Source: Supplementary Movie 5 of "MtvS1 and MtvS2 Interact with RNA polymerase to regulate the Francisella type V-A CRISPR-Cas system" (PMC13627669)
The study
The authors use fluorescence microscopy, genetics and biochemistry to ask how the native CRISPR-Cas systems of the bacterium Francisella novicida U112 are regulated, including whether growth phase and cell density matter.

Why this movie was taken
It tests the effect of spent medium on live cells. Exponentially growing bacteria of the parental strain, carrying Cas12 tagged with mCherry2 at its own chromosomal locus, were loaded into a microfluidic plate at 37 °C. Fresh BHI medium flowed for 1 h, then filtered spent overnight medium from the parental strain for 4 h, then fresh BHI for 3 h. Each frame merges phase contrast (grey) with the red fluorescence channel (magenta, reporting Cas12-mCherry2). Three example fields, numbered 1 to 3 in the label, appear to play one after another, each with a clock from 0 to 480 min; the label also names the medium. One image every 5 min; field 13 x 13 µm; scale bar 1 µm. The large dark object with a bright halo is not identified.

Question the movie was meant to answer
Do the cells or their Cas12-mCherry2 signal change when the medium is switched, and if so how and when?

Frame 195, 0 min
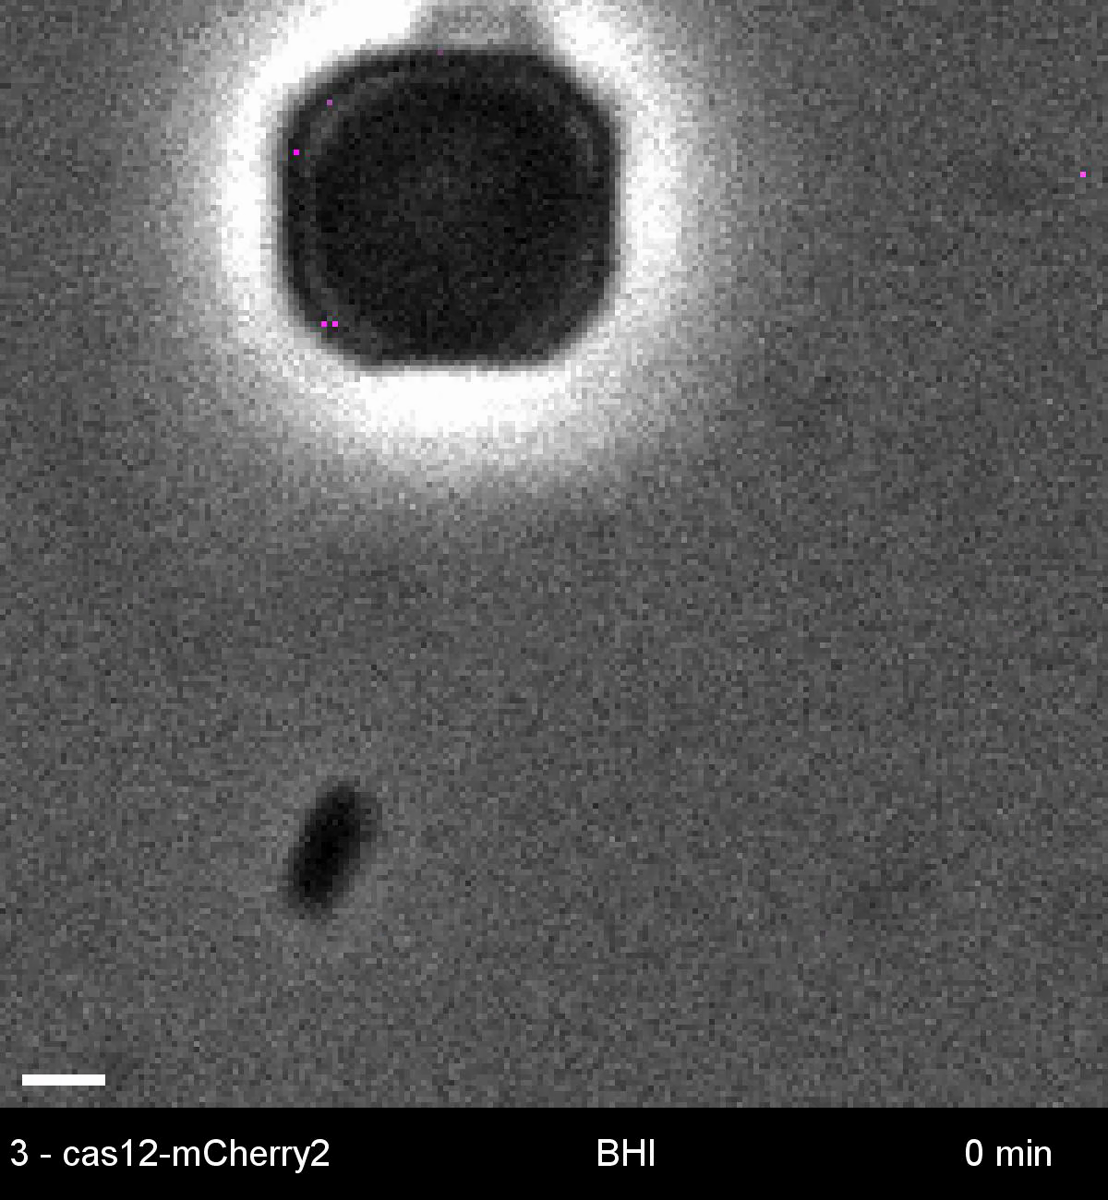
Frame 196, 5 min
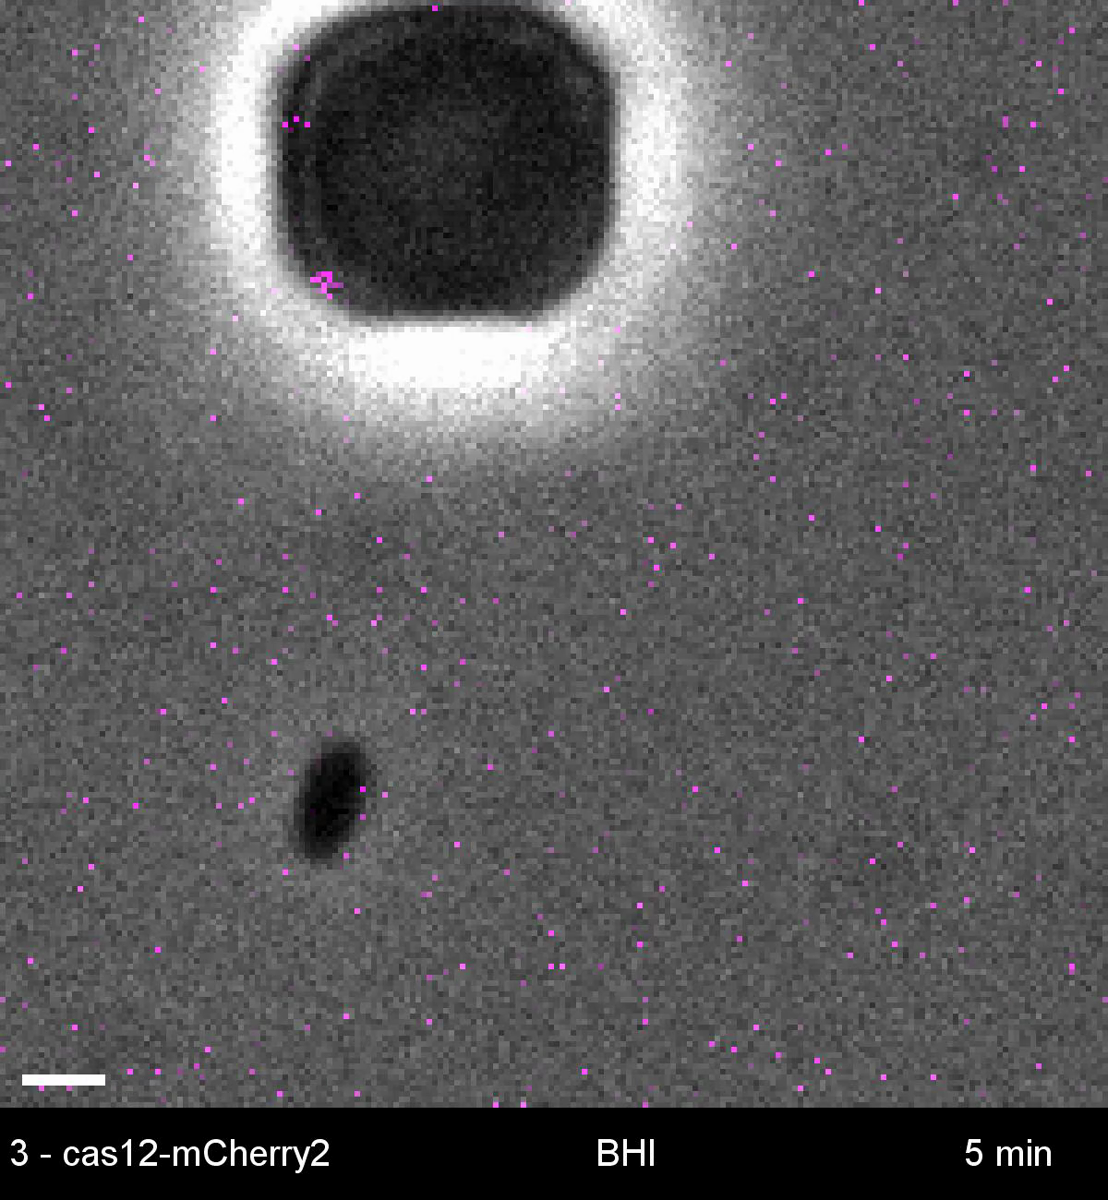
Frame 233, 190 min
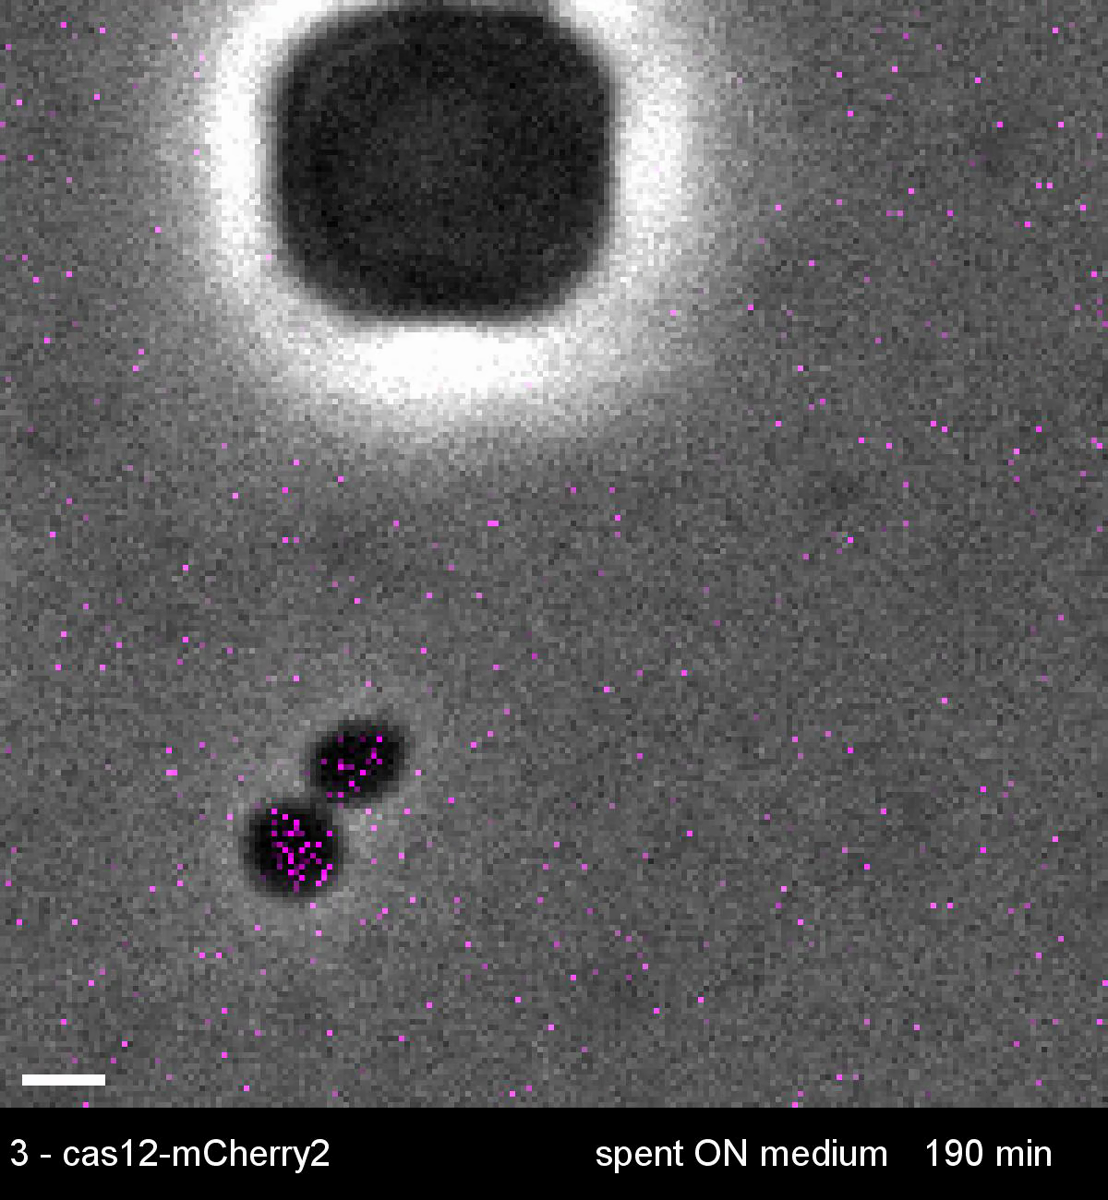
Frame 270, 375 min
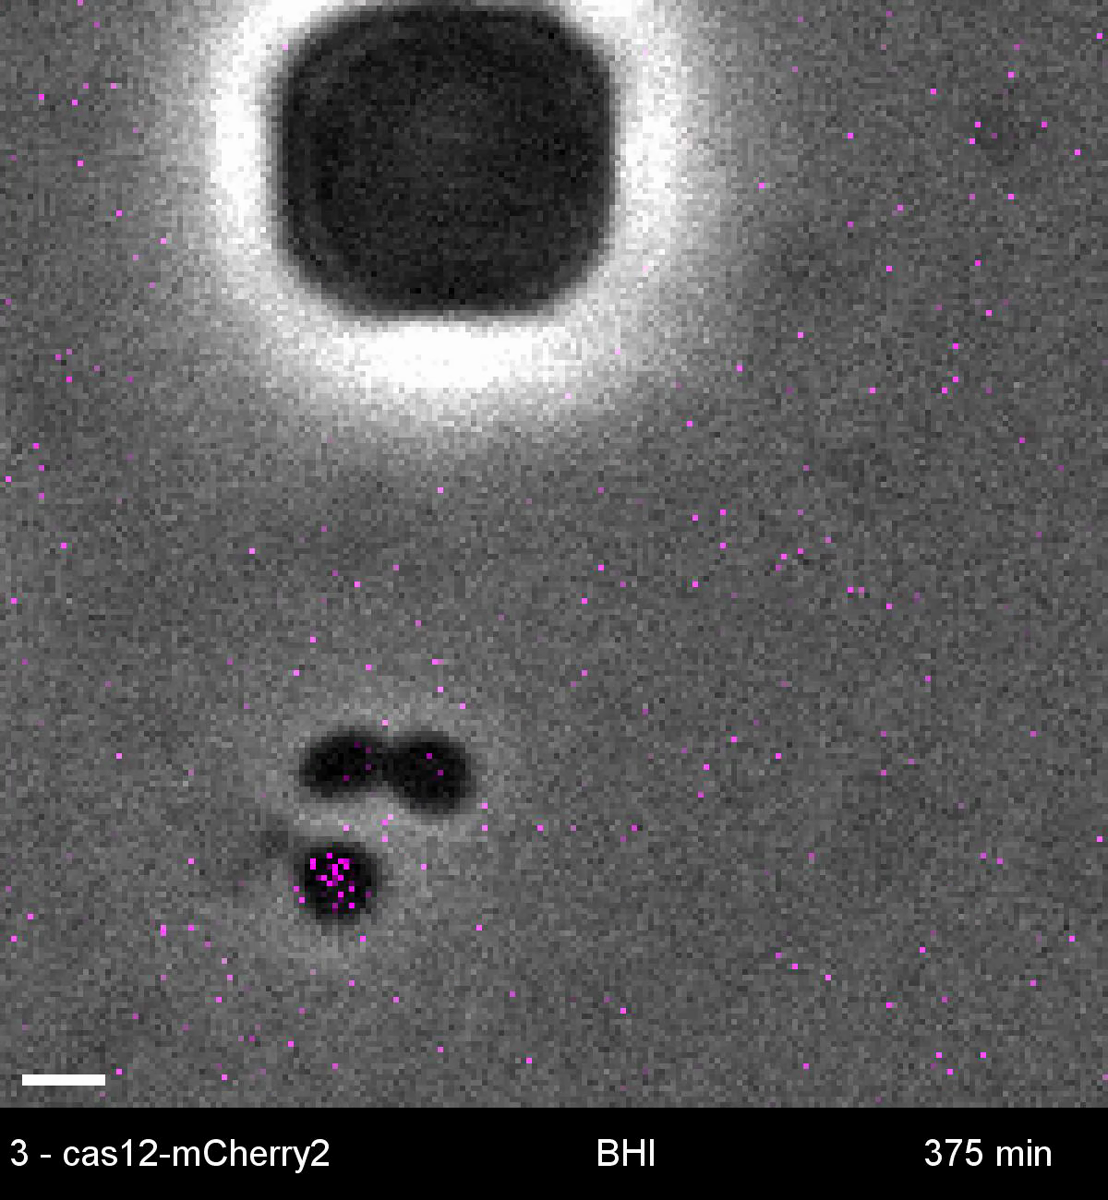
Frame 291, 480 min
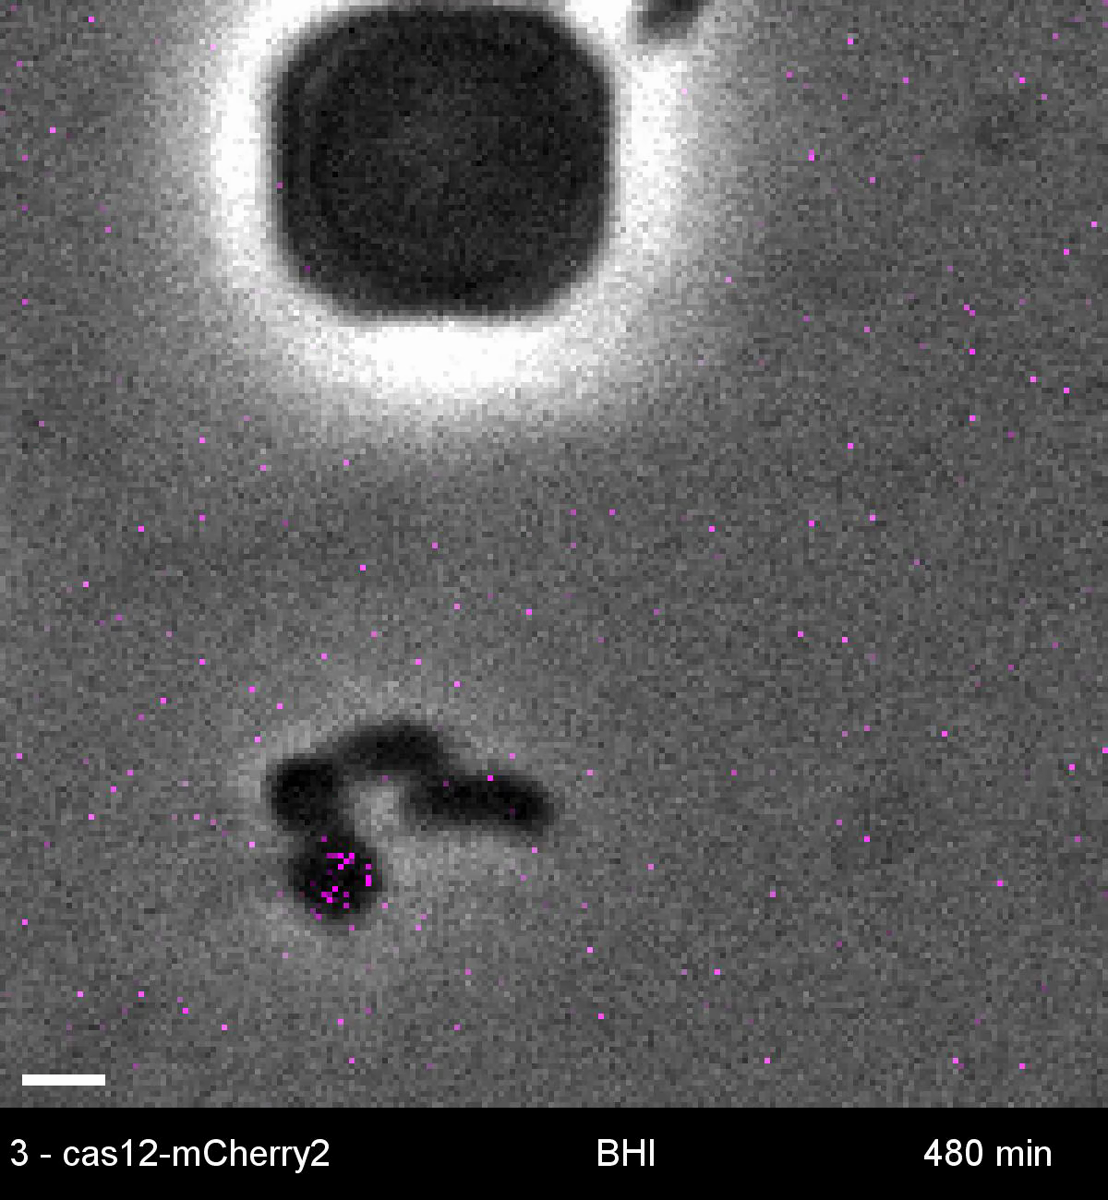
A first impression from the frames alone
A round cell pulls away from faint grey material, shrinks and keeps its Cas12. Seen: within about 10 min of the return to BHI, the cell becomes irregular with a grey extension. It then sits beside faint material left at its former position, is about 30% smaller in area, stays sharply dark and has denser Cas12 signal. It remains round to 480 min, while its sister divides. Ordinary lysis would lose contrast and cytoplasmic protein. Inference: the cell may have shed a bleb or outer envelope, or its protoplast may have squeezed out of a weakened wall during the medium change. Loss of an organised wall template could explain why it does not rebuild a rod. This is one cell, and a tilt onto its end is not fully excluded.

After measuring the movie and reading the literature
One starved round bacterium leaves grey material behind
Within about 20 minutes of getting fresh medium back, one of eight Francisella cells in this movie moved off its spot, left faint grey material behind, shrank by a third in outline and stayed dark, round and Cas12-positive for nearly three hours without dividing, while the other seven went back to growing.

The tests that would name the mechanism, envelope and viability labels with fast z-stacks, cannot be run on these files. What follows is one event in 1 of 8 cells of this movie, and in none of about 19 cells in Movies 6 and 7.

Francisella novicida rods become cocci in spent medium and mostly turn back into rods when fresh BHI returns. In field 3 one of two sisters does something else, and the first reader's description holds. At 300 min the lower cell is a dark disc, 1.10 x 1.07 µm. At 305-310 min it blurs, shifts to the upper left and shows a grey extension. By 320 min it lies about 0.68 µm away to the lower right, with faint grey material left in its old outline. The outline falls from 0.91 to about 0.61 µm² by 325 min and then holds for over 100 min, at three thresholds, with a sharp edge and almost unchanged darkness. The pillar rules out drift, and a tipping rigid ellipsoid cannot give these dimensions.

It is not an emptied ghost. Its Cas12-mCherry2 pixel density rises from 25 to 40%, while the sister falls from 16 to 6%. Denser packing fits, but the display is thresholded and cannot prove that protein was conserved. The cell stays round and undivided to 480 min.

The best reading, about 50%, is that the cytoplasmic body left or lost part of a loosened envelope. The nearest published work supports the premise: U112 in conditioned stationary-phase BHI expands its polar periplasm and extends its outer membrane. Vibrio cholerae spheroplasts expel excess periplasm before regrowth. A serious rival, about 33%, is partial lysis followed by condensation of a dead or resealed cell: the Cas12 reading dipped during the blur, and weak magenta on the residue side could be leakage.

The idea that losing a wall template blocks rod recovery does not stand. By eye about 6 of 27 cells failed to return to rods, and only this one clearly left a residue; a field 1 cell left a grey stalk and still became a rod. A Movie 6 cell kept its reporter without shrinking. One Movie 7 cell shrank by about a fifth but faded in place. Sampled frames of heat-treated spent medium and constant BHI show no such event.

The paper's searched text, Supplementary Fig. 4 and peer review describe reversible rounding only; Fig. 4 images were not available to open. The event is real and, as far as checked, unreported there, but it is a single cell and a new case of a known kind.

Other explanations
1. Partial lysis with resealing, or death with condensation: some cytoplasm escaped as grey matter and the rest collapsed into a dense, perhaps dead, body. About 33%. For: dark extension and low magenta at 305-310 min, magenta 4-5% in western sectors against 1-3% in most others, no growth, late signal loss. Against: whole-cell thresholded Cas12 signal afterwards is not lower (about 123 before, about 166 after), though that sum is nonlinear and cannot prove conservation.
2. Release of a large outer-membrane bleb only, wall kept. About 11%; images cannot separate it from the best explanation.
3. Tipping on end or leaving focus. About 2%. The cell was already 1.10 x 1.07 µm in projection; a rigid ellipsoid so projected cannot show a longest axis of 0.91 µm in another view. Edge sharpness recovers.
4. Debris landing by chance. About 3%. It appears within 5-10 min, partly inside the old outline, joined to the cell in frames 256-258.
5. Display, drift or splice artefact. Below 1%: even frame differences (13.0-14.0), stable pillar.

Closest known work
Nearest: PMC12153307 (opened). F. novicida U112 in conditioned stationary-phase BHI or without cysteine develops expanded polar periplasm and outer-membrane tubes that are released; cysteine-starved cells have a more rounded cytoplasm. Same strain, near-identical trigger. It uses fixed or frozen snapshots, with no return to fresh medium and no body leaving a residue.
PMC10602287 (opened in part): V. cholerae spheroplasts form when cell content escapes the envelope; on return to growth, excess periplasm is expelled as vesicles before elongation. Same idea, live; differs in species, L-arabinose trigger and recovery to rods.
PMC9981463 and PMC7991099 (abstracts only): extrusion of wall-deficient Listeria, and E. coli L-form conversion; other triggers.
Left as new: a live record in one F. novicida cell of a body separating from residue at return to fresh medium.

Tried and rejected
Rejected: tilt, lasting defocus, drift, splice, single-threshold effect.
Not settled: Cas12 in the residue. 6.4±2.2% magenta against 0.8% in a patch of only 0.026 µm² without drift correction; drift-corrected western sectors 4-5% against 1-3% in most others. Too close to the cell to claim or exclude leakage.
Not used: integrated phase deficit of the residue, contaminated by the missing halo.
Movie 7 field 2 lower cells stay round; the upper of the pair lightens from 0.15 to 0.33 of background at 335-380 min but keeps most of its area, and may have lifted out of focus. Movie 7 field 1 upper-right cell stays round and undivided but enlarges. Both speak against shedding as the usual reason for failing to regrow.
Movie 6 field 3 top cell keeps its reporter without shrinking: red index 57 at 300 min, 42-59 to 380 min, area 0.83-1.02 µm², while nearby cells fall to about 1-10. Reporter retention therefore does not need detachment.

